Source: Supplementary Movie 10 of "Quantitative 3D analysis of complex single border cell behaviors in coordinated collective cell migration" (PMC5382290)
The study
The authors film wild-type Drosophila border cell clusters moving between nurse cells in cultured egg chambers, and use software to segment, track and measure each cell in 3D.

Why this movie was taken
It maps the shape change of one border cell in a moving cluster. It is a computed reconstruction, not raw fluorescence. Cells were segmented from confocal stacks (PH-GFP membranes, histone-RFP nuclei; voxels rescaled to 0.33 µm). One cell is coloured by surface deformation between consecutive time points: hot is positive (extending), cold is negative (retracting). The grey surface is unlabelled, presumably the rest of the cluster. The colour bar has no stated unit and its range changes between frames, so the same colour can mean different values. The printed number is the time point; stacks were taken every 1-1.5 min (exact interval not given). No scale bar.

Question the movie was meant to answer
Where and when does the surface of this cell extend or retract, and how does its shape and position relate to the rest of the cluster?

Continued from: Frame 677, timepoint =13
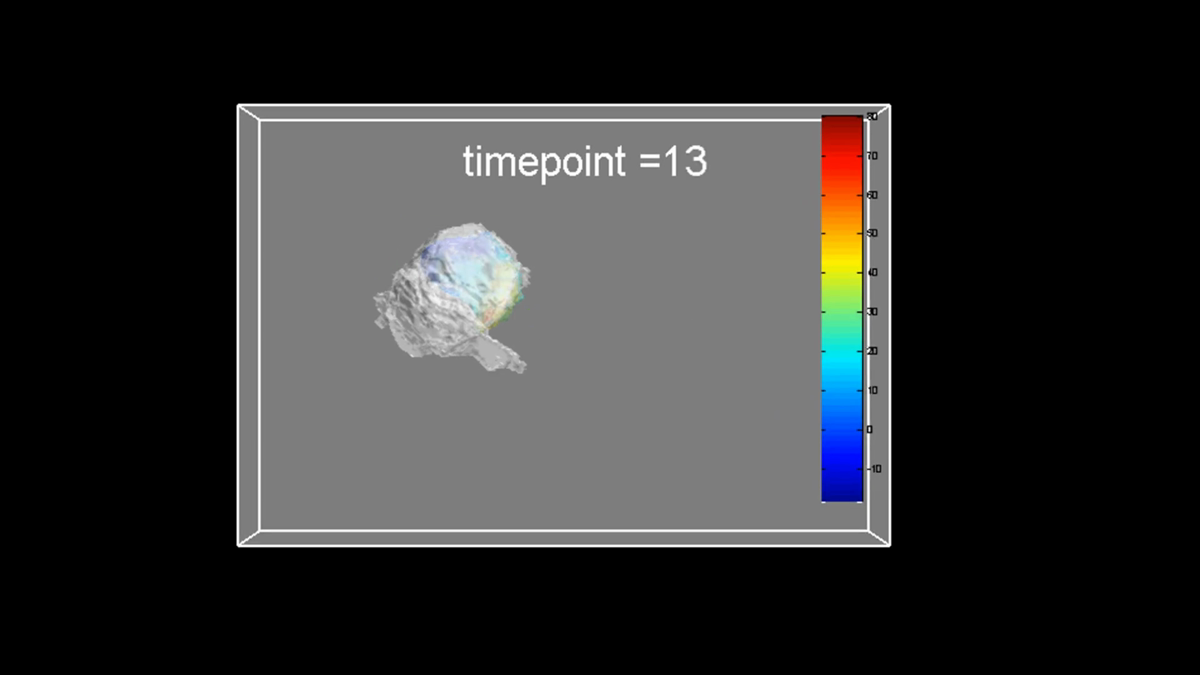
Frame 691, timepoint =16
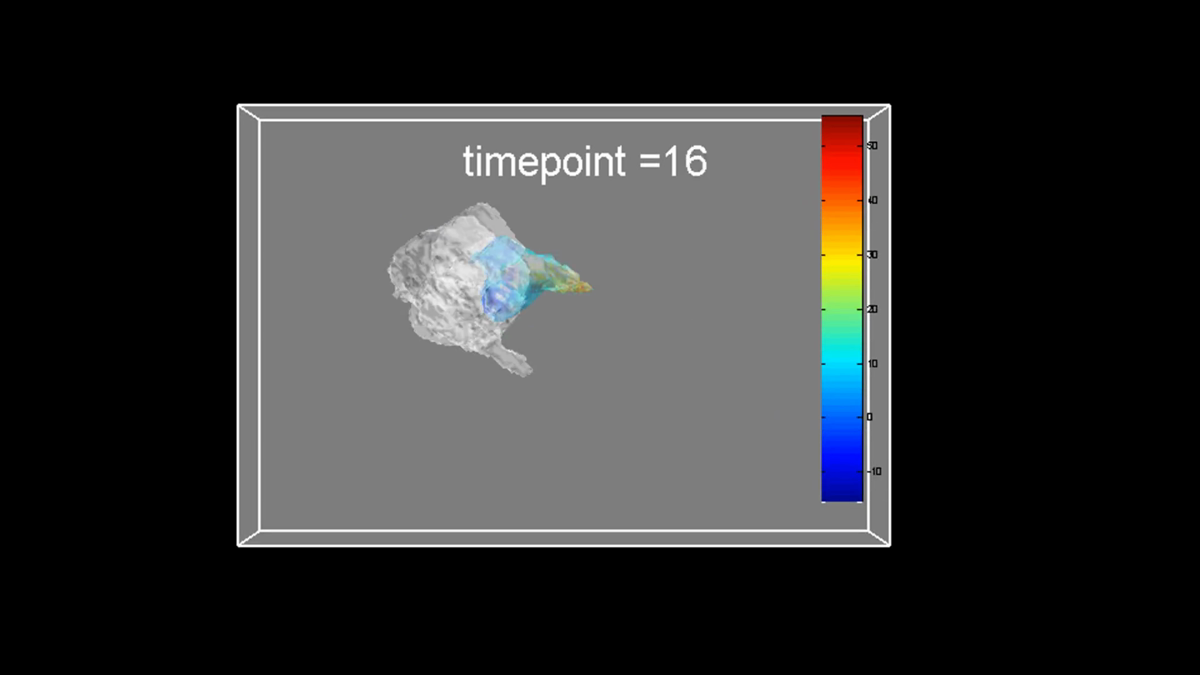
The mapped cell turns from spreading among its neighbours to sending out a protrusion beyond the cluster. At 14 it extends by about 15-20 units along the side gained at 13. That side becomes a pointed corner at 15, then a long taper at 16 whose tip gains roughly 30-40 units, while the body extends only slightly and its lower inner lobe, which was extending at 15, is still or mildly retracting. Probably Rac-driven actin drives the tip as myosin-assisted contraction withdraws the base. The taper could grip a nurse cell, though none is visible.

Neighbours now cover ground the cell held at 13, so it has shifted within the group. Because the gained side persists and grows, segmentation error alone is less likely. The authors' nuclear movie agrees: the mapped cell's nucleus is foremost again by 14, and the neighbour that was ahead of it at 8 lies toward the rear, so the earlier order has reversed. Neighbours' processes at the opposite end lengthen at 14, then withdraw by 16, and the body shifts modestly toward the new protrusion, the way it has drifted since 2. The cell is therefore probably taking the lead, although no nurse cells are shown to exclude drift.

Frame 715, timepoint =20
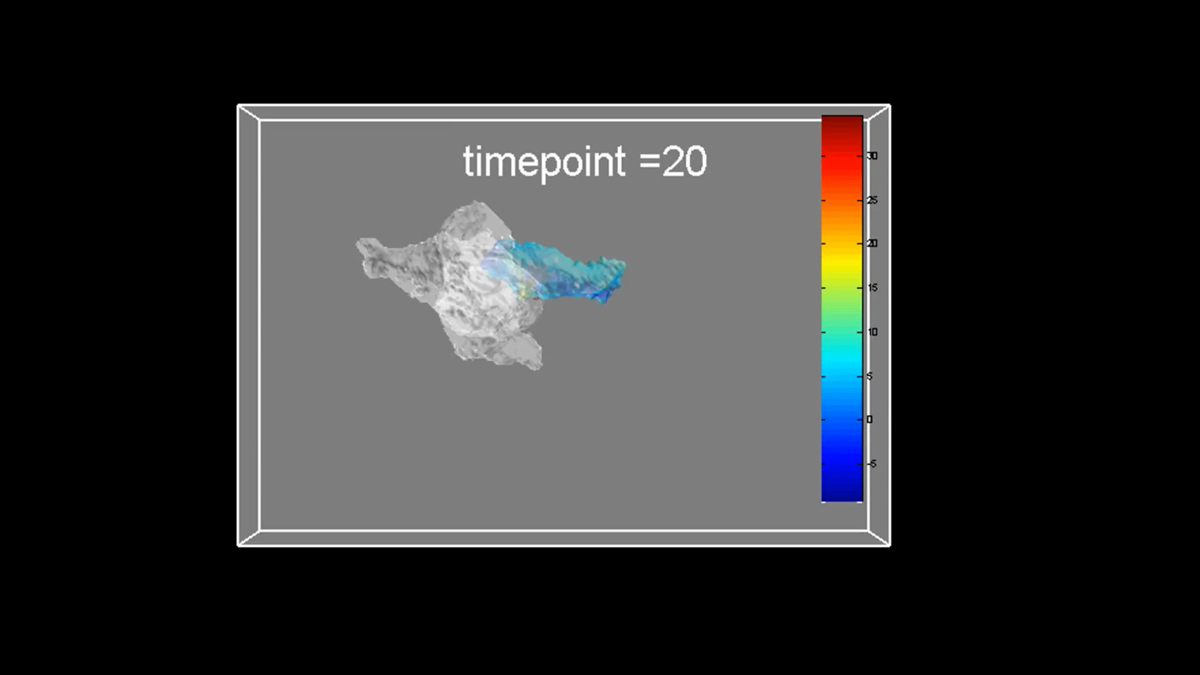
The mapped cell consolidates its outward protrusion, moving its bulk out of the cluster into a thick arm; the authors' nuclear movie places even its nucleus in the arm's base by 19. Between 16 and 17 its lower inner lobe shrinks and retracts, by up to about 15 units, as the tip gains roughly 10. The tip advances more slowly through 19, widening into a blunt, ragged end. Probably Rac-driven actin advances the tip while contraction draws the cell body after it. At 20 most of the arm still maps at about +5, but its lower edge is nearly still and the tip reaches no farther, so the arm is thickening rather than lengthening. A small patch at its base, overlapped by neighbours, extends by about 15. The tip may have stalled or be gripping a nurse cell.

The cluster body shifts modestly toward this arm, strengthening the case for this cell as leader. At the opposite end, neighbours draw out a long, knobbed process, mostly by 19. Its tip moves beyond the outline at 16-17, so it is not simply a rear left behind. The nucleus at its base belongs to the neighbour that was ahead at 8, which may now be pulling the other way. The lower process forks, then shortens and blunts, while a pointed neighbour lobe rises opposite it. Competing protrusions may be limiting net advance.

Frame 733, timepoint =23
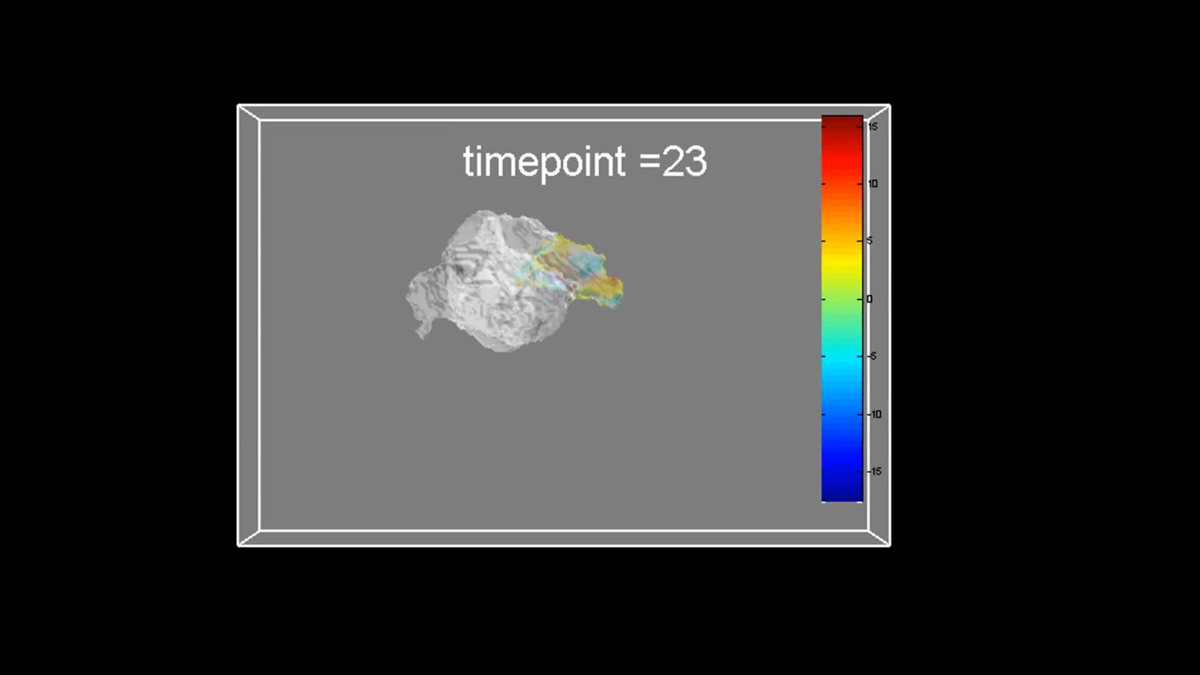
The cluster now moves up to the mapped cell's protrusion, the strongest evidence so far that this cell leads. Its far tip stays almost in place from 20 to 23 while the cluster body shifts toward it by about a sixth of its width and the exposed arm shortens, as if the tip grips and the group is drawn forward. From other work, E-cadherin adhesion to nurse cells and myosin-driven contraction could supply the grip and pull. Neighbours spreading over the arm's base could also shorten it.

The neighbours' opposing process collapses first, mostly at 20-21, and their lower process is gone by 22, so the cluster rounds up. In the authors' nuclear movie the nucleus at the base of the opposing process moves forward by about half the body's width, ending beside the mapped cell at 23. Part of the body's advance is therefore one neighbour changing place, and both movements fit my suggestion that competing protrusions were limiting advance. A short hooked lobe then bulges from the rear at 23.

The tip remains dynamic. At 22 it forks, extending by about 10 at the upper prong while the notch mildly retracts; by 23 the upper prong is lost and the lower one persists, mostly extending by about 5. Probably only the better-attached branch is kept.

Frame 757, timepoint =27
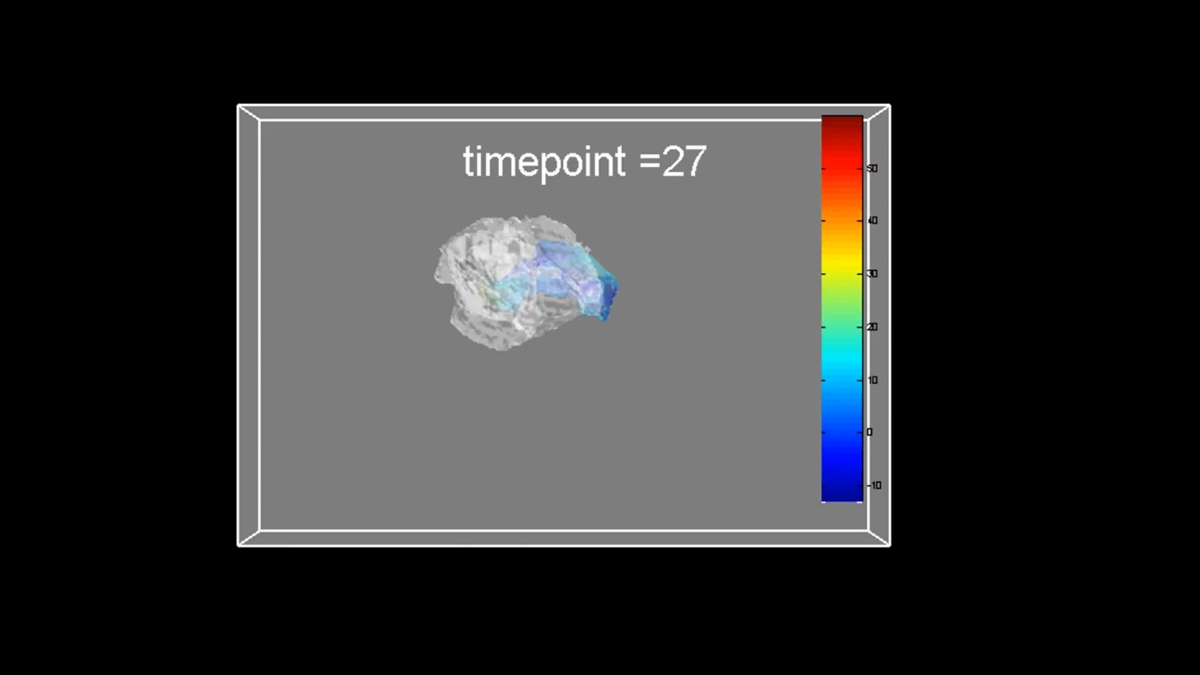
The mapped cell stops advancing at its tip and instead reaches back among its neighbours. Through 24-25 the exposed arm mostly extends by about 2-4 as its tip flares, then narrows, but the tip gains little ground. By 26 the arm's upper side is nearly still and its lower rim extends by about 5, while the end buried in the cluster extends by about 10. On the rescaled bar at 27, the blunt tip has drawn back slightly and its outermost rim is near or just below zero, whereas the buried end has gained about 10-15, and about 30 in a small patch. Probably grip at the front is weakening while actin drives this end along neighbouring border cells, again consistent with contacts being remodelled. Segmentation could exaggerate the inner gain. In the authors' nuclear movie the mapped cell's nucleus remains the foremost, so it has not given up the front.

At the rear, the neighbours' hooked lobe thins into a tail on a narrow neck, then collapses between 26 and 27, as if adhesion gave way under contraction. The cluster rounds up as its body keeps moving toward the tip, by about a tenth of its width over these four intervals, less than half the pace of 20-23.

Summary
Border cells migrate as an adherent group. From other work, Rac-driven actin extends protrusions, E-cadherin grips nurse cells and neighbours, and myosin helps retract. Here one cell loses and regains the front over roughly 25-38 minutes. From 2 to 12 it pulled in its free tip and extended among its neighbours, with a broad spread at 8 that was lost by 11-12, while a neighbour's process took the front. At 13 it spread from its opposite, outer flank. By 16 that side was a long taper, which thickened into an arm by 20. The neighbours' opposing process collapsed at 20-21, and the cluster body moved up to the arm by 23. By 27 the tip had stalled and drawn back slightly while the buried end extended. The cluster shifted toward this side throughout, by about half its length in total: nearly a third of that came before 12, and the fastest advance was at 20-23. No nurse cells are shown to exclude drift.

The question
The movie largely answers where and when this cell's surface changes: at its inner upper corner (5), at its inner end (8), on its outer flank (13), at its free tip (16), and at the buried end (27). It also shows the cell slipping back over the cluster (9) and then projecting ahead of it (16-20). The other cells share one unlabelled surface, so this movie alone cannot show which neighbours were exchanged. The authors' nuclear movie (Movie 6), whose outline and timing match this cluster, fills the gap. The nucleus matching this cell is foremost at 2, behind two neighbours' nuclei at 8, and foremost again from 14. That supports their reading of exchange, although whole-cluster rolling may contribute and some nuclei overlap at 6 and 12-13. The changing, unitless scale, whole-cell displacement and possible segmentation errors, especially at 8 and 13, limit comparison of magnitudes.

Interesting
1. Leadership passes to a neighbour and back. In the nuclear movie the neighbour ahead at 8 lies at the rear by 16 and at the base of the opposing process by 19-20. The cluster still drifts forward while the mapped cell is not leading, so advance may not depend on any one leader. Moderate confidence; locally photo-inhibiting Rac in the current leader, with nurse cells labelled as a reference, would test it.

2. That opposing process collapses just as the body begins its fastest advance (20-23, about twice the average pace), and its probable owner's nucleus then moves up beside the leader. Competing protrusions may restrain the cluster until one lets go. Low to moderate confidence, from one event. Laser-cutting such processes should release an advance, and E-cadherin tension sensors could reveal the load.

3. The flank that spreads among neighbours at 13 becomes the free protrusion by 16, and at 27 a stalled tip accompanies extension of the buried end. One cell may redirect its actin between contacts and outward protrusion. In other border cells, Rac activity switches between protrusions and peripheral actin cables, whereas inhibiting Rac at inner contacts had no effect (PMC9556596), so contact extension may not depend on Rac. Low confidence, because segmentation or volume redistribution could contribute. Mosaic labelling of single cells with an actin reporter and Rac and Cdc42 sensors would test it.

